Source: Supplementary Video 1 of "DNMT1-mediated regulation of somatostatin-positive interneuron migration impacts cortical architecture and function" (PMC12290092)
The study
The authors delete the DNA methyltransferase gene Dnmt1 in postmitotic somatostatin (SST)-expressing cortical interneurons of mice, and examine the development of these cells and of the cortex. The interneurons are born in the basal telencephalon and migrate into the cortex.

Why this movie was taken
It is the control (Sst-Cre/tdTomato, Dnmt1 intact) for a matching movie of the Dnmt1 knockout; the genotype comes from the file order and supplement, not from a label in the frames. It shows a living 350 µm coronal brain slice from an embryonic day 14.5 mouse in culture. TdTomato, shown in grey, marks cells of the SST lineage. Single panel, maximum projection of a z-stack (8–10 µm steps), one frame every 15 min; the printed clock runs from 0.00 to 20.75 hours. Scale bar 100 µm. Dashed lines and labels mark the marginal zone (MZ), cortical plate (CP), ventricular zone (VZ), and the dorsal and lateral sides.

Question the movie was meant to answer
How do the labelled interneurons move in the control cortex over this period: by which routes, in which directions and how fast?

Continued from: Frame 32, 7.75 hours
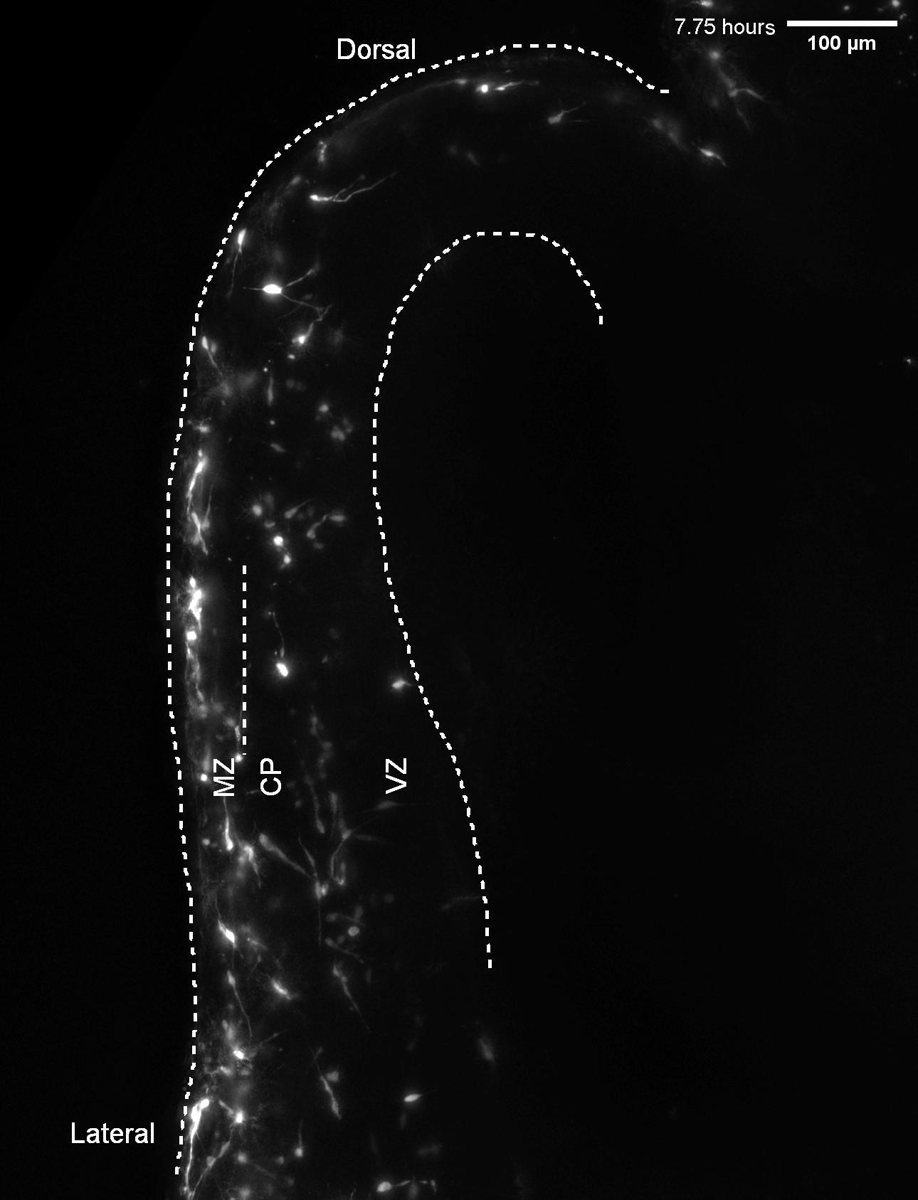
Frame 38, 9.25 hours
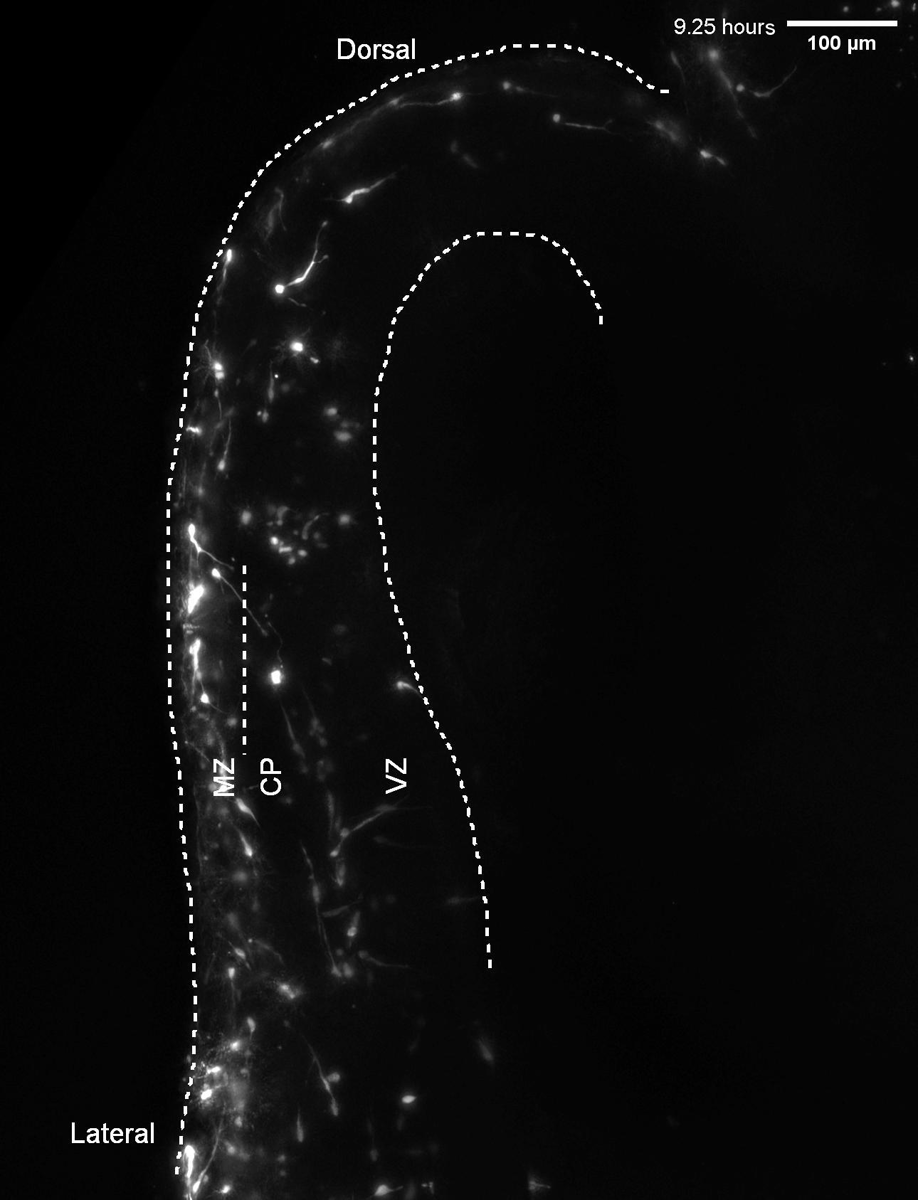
The interneurons now leave and re-enter the marginal zone at the same time. Beneath the lateral pia, one cell first extends an oblique process toward the cortical plate, then from about 8.50 hours its soma follows by 35–40 µm (near 50 µm/h). The process tip already lies in the plate, though the soma has not crossed the boundary. A second cell starts along almost the same path, perhaps sharing a cue or substrate. Farther laterally, a soma climbing along the plate border bends toward the pia, about 60 µm in all and mostly after 8.25 hours. The cell that had slid into the plate along its oblique process backs out by 35–40 µm from 8.50 hours, so entry is reversible.

The cell that left the pia earlier holds still while its fork becomes one thick dorsomedial process, so radial exit is probably followed by renewed tangential steering. Under the dorsal pia, the merged pair separates: the brighter soma, probably the leader, moves about 25 µm laterally and the dimmer one about 15 µm medially.

Several cells in the plate and deep band lose processes and round up, and one group becomes small bodies; they may be stopping or dying. The ventricular cell's process swings back toward the ventricle without departure, weakening the turning-back idea for now.

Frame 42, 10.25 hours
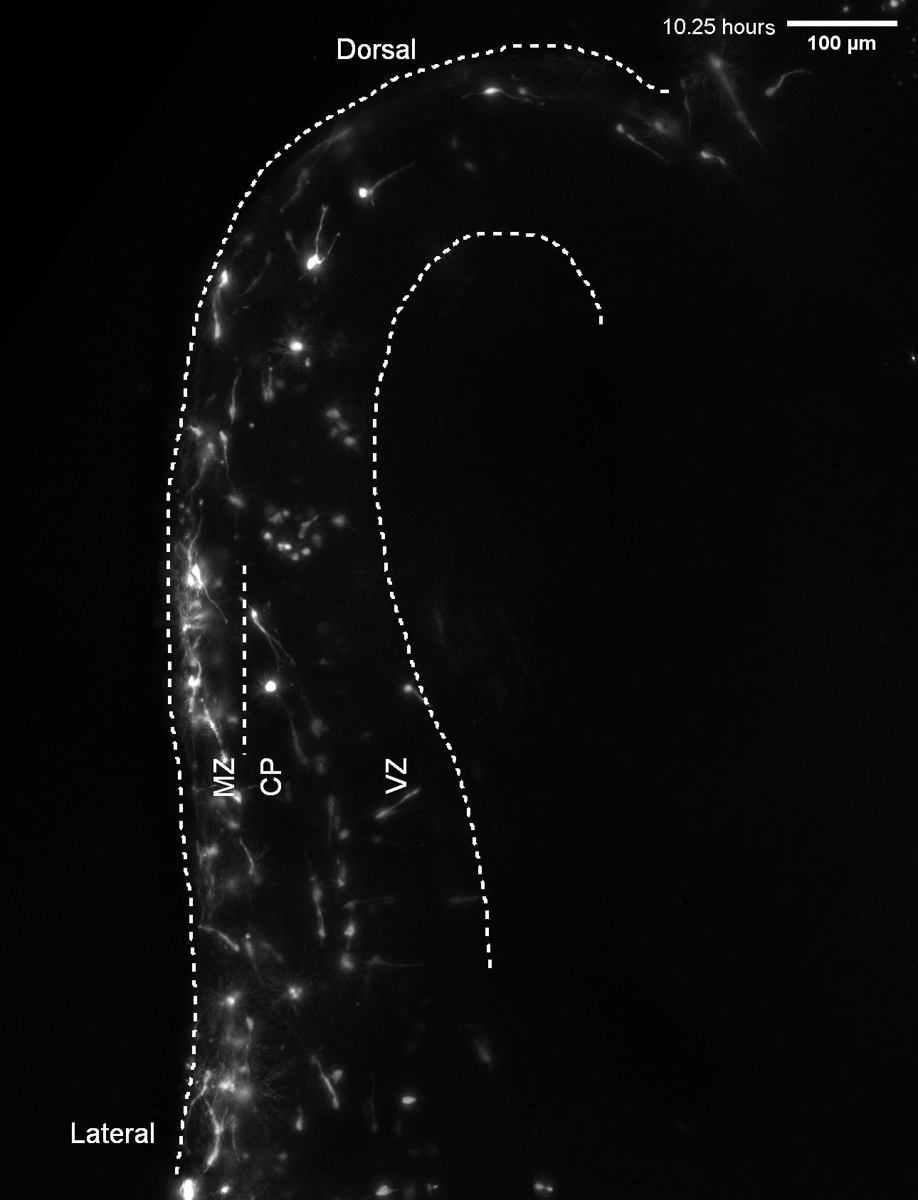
The interneurons now carry earlier choices through to soma translocation. The lateral cell facing the cortical plate stays still until 9.50 hours, then its soma accelerates along its oblique process, covers about 50 µm and crosses out of the marginal zone. Its leading process ends forked, so it is probably choosing direction again. The follower does not copy it: its soma appears to slide laterally beneath the pia by about 40 µm, weakening the shared-path idea, though overlap blurs its identity.

The cell that left the pia earlier advances about 40 µm dorsomedially, confirming renewed tangential travel after radial exit, and forks again. Nearby, two superficial cells pass in opposite directions, one dorsally by about 45 µm, the other laterally by about 50 µm, so position alone does not set direction. Under the dorsal pia, the bright cell that had turned laterally stops at 9.50 hours and slides about 35 µm back medially, mostly after 10.00 hours, so a reversal can be brief. The more medial dorsal cell runs about 55 µm farther medially, then pauses after 10.00 hours.

A second deep cell appears to follow an oblique process toward the ventricle by about 50 µm; the cell already there remains parked.

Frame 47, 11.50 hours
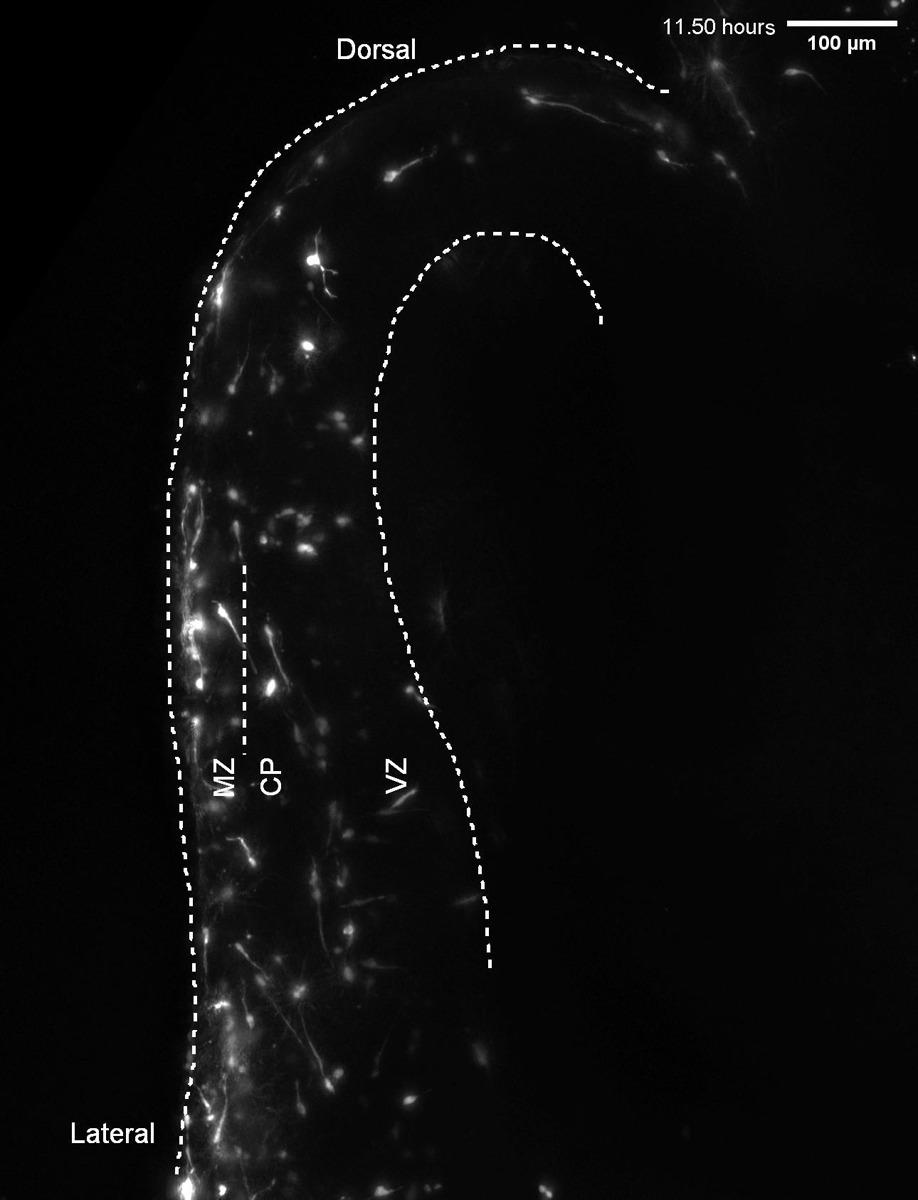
The interneurons continue to leave the marginal zone along the same oblique route. A second lateral cell sends its process across the plate border, holds its soma nearly still until about 11.00 hours, then pulls it about 30 µm in half an hour; the soma itself has not crossed. This revives the shared-path idea I had weakened, perhaps through a common substrate or cue, although crowding leaves open whether this is the original follower. The first cell creeps about 20 µm deeper into the plate as its fork resolves into one process.

Another cell near the marginal-zone border runs laterally about 80 µm (near 65 µm/h), apparently passing a stationary neighbour. Under the dorsal pia, the bright cell that had reversed creeps steadily medially by about 40 µm, past its dim former partner, behind a process now roughly 100 µm long, so a long process does not guarantee fast travel. Ahead of it, the more medial dorsal cell covers about 45–50 µm.

Where the cortex curves, a parked cell shortens its dorsal process while a branched process grows from the opposite side of its soma, a repolarisation. A dim second cell beside it starts inward along its own thin process. The cell at the ventricle stays parked.

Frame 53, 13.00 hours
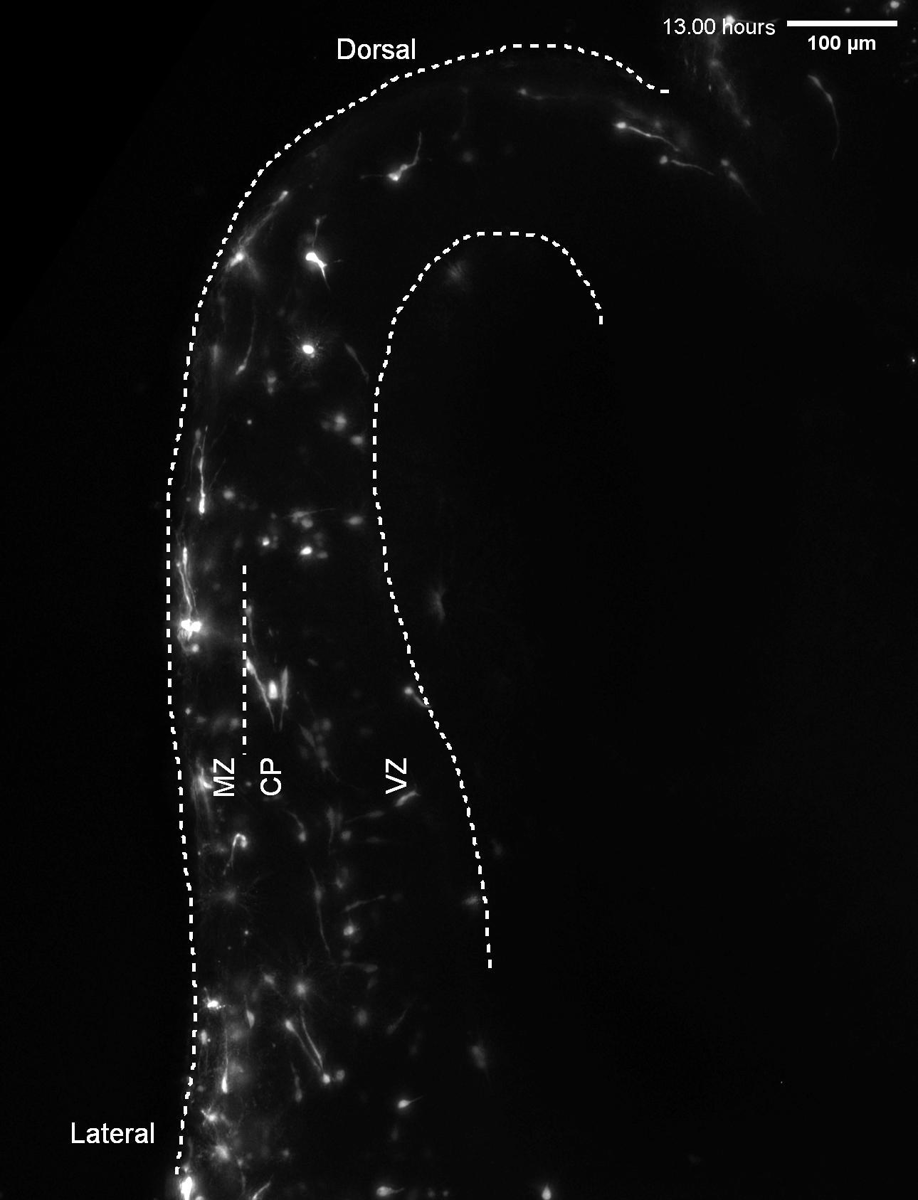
The interneurons now feed into the cortical plate in file. The second lateral cell pulls its soma about 55 µm along its oblique process and crosses the plate border near 12.50 hours, while the first moves about 40 µm deeper, mostly before 12.25 hours. A third cell slides about 75 µm laterally along the border behind them, mostly by 12.50 hours. This strengthens the shared-route idea, although no common substrate is visible.

Beneath the dorsal pia, the bright cell switches from creeping to a run of about 85 µm, mostly by 12.25 hours, then nearly halts, so a long process can precede either pace. Beneath the lateral pia, one cell edges dorsally while its neighbour moves laterally, keeping traffic two-way.

At the curve, the parked cell's inward process reaches nearly 60 µm by 12.50 hours, then retracts by more than half as a dorsal one regrows by 13.00 hours, so its repolarisation is provisional: it seems to test opposite directions without moving its soma. The dim second cell crosses the tip of that process and travels about 70 µm inward, ending as a spindle near the ventricular border. The cell already at the ventricle stays parked.

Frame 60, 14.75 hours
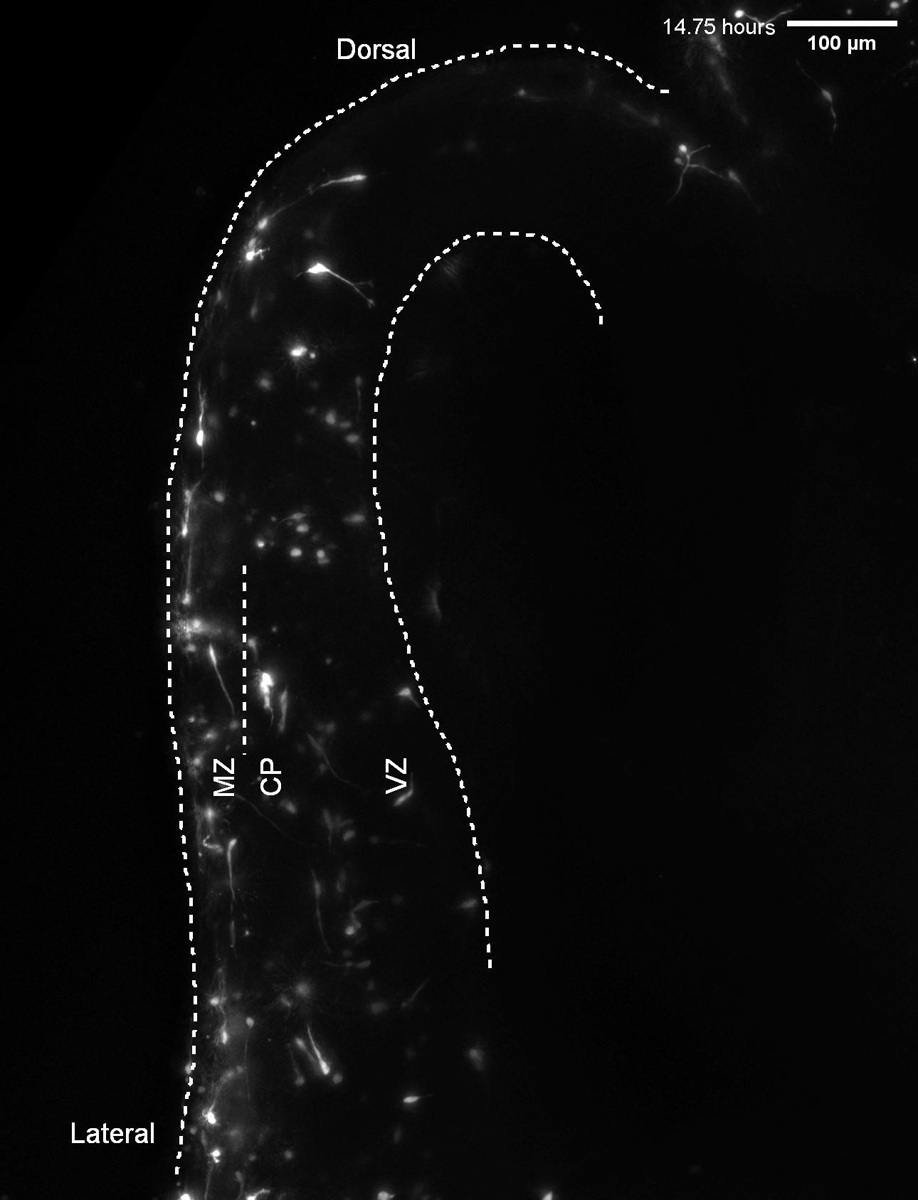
The interneurons now spend much of their time re-choosing direction. At the cortical curve, the parked cell loses its regrown dorsal process and sends out two inward ones; one lengthens from about 14.00 hours to some 55–60 µm and forks, while its soma shifts only about 10 µm. It has repolarised inward a second time. A dorsal cell likewise swaps a dorsomedial process for a long lateral one, and its soma follows by about 30 µm, mostly after 14.25 hours.

The bright dorsal cell runs about 60 µm medially, catches its neighbour and halts; processes then fan out around the pair, probably renewed sampling. Beneath the lateral pia, a soma climbs about 60 µm dorsally in steps (near 35 µm/h).

In the plate, the second cell advances about 20 µm and comes to overlap a resident soma, with the first just beyond it. The third edges about 30 µm along the border and stops some 35 µm short of them, so the file bunches without all three meeting. Another cell leaves the pial cluster along a similar oblique course, supporting the shared route, but remains in the marginal zone.

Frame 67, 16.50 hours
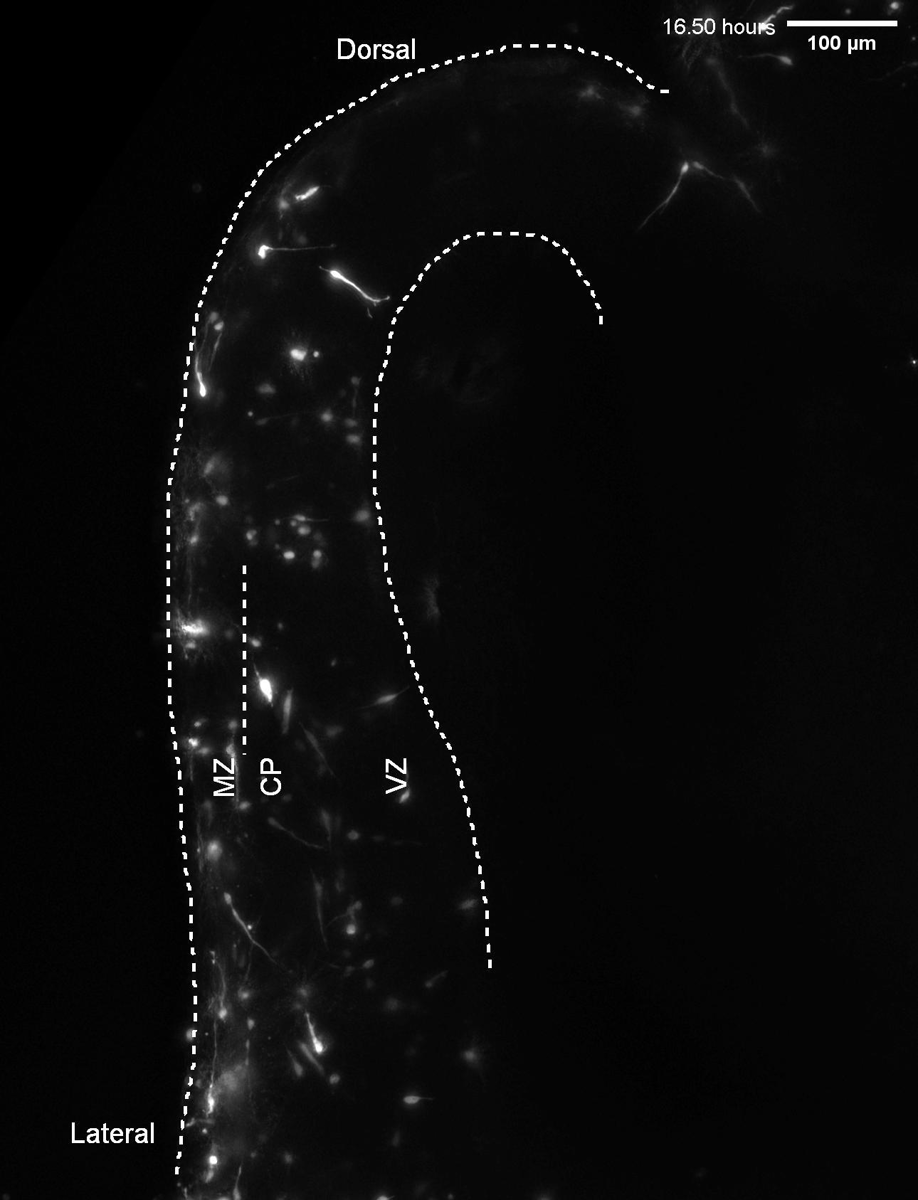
The interneurons now carry several of their direction choices through, with exploration and soma travel still separate. At the cortical curve, the repolarised cell drives its inward process to the ventricular border, where it forks again, yet its soma follows by only 10–15 µm. Closer to the pia, a cell replaces a hooked process with a straight inward one that grows roughly 45 µm in the last half hour while its soma stays put, so it may leave the superficial layer next. The dorsal cell that reversed creeps laterally, then stretches in a final jump, about 40–45 µm in all.

Beneath the pia, one soma climbs dorsally about 40 µm, mostly before 16.00 hours. Farther laterally, another advances about 45 µm the other way while its process bends obliquely toward the plate.

The latest cell to leave the pial cluster seems to slide laterally along the plate border without crossing, which weakens the shared-entry idea. The cell that had parked beside the ventricle since about 6.75 hours edges about 15–20 µm away from it and from about 15.50 hours extends a process toward the pia, so after many hours it seems to be turning back.

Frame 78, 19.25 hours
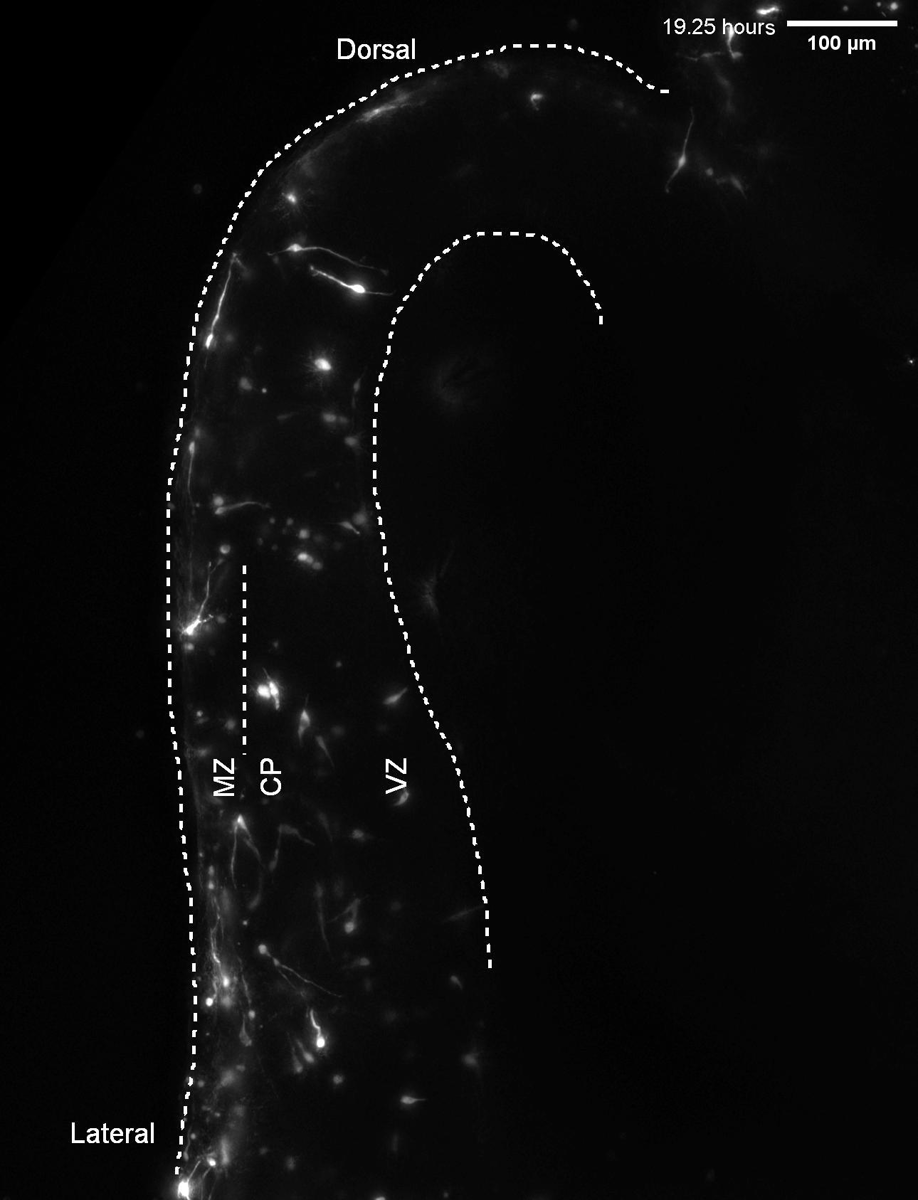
The interneurons at the cortical curve now carry inward processes through to nuclear movement. The repolarised cell's soma finally follows by about 25 µm, mostly by 18.00 hours, then parks; its inward process shortens while a thick one builds on the pial side, perhaps preparing a turn back. The more superficial cell also grows a competing dorsal branch, withdraws it, and only after 18.75 hours pulls its soma about 30 µm along the inward process. This fulfils the predicted exit and supports branch selection before nuclear pulling.

Beneath the pia, one soma climbs dorsally about 40 µm, mostly after 17.50 hours, behind a long process. Another appears to pass it laterally and travel over 100 µm (near 40 µm/h), although their overlap blurs identity. Farther laterally, a new cell points inward and begins to follow.

One lateral cell slides about 50 µm obliquely deeper, mostly before 17.50 hours, reviving oblique entry as a recurring route. The earlier file in the plate stays bunched, so entry probably precedes a long pause.

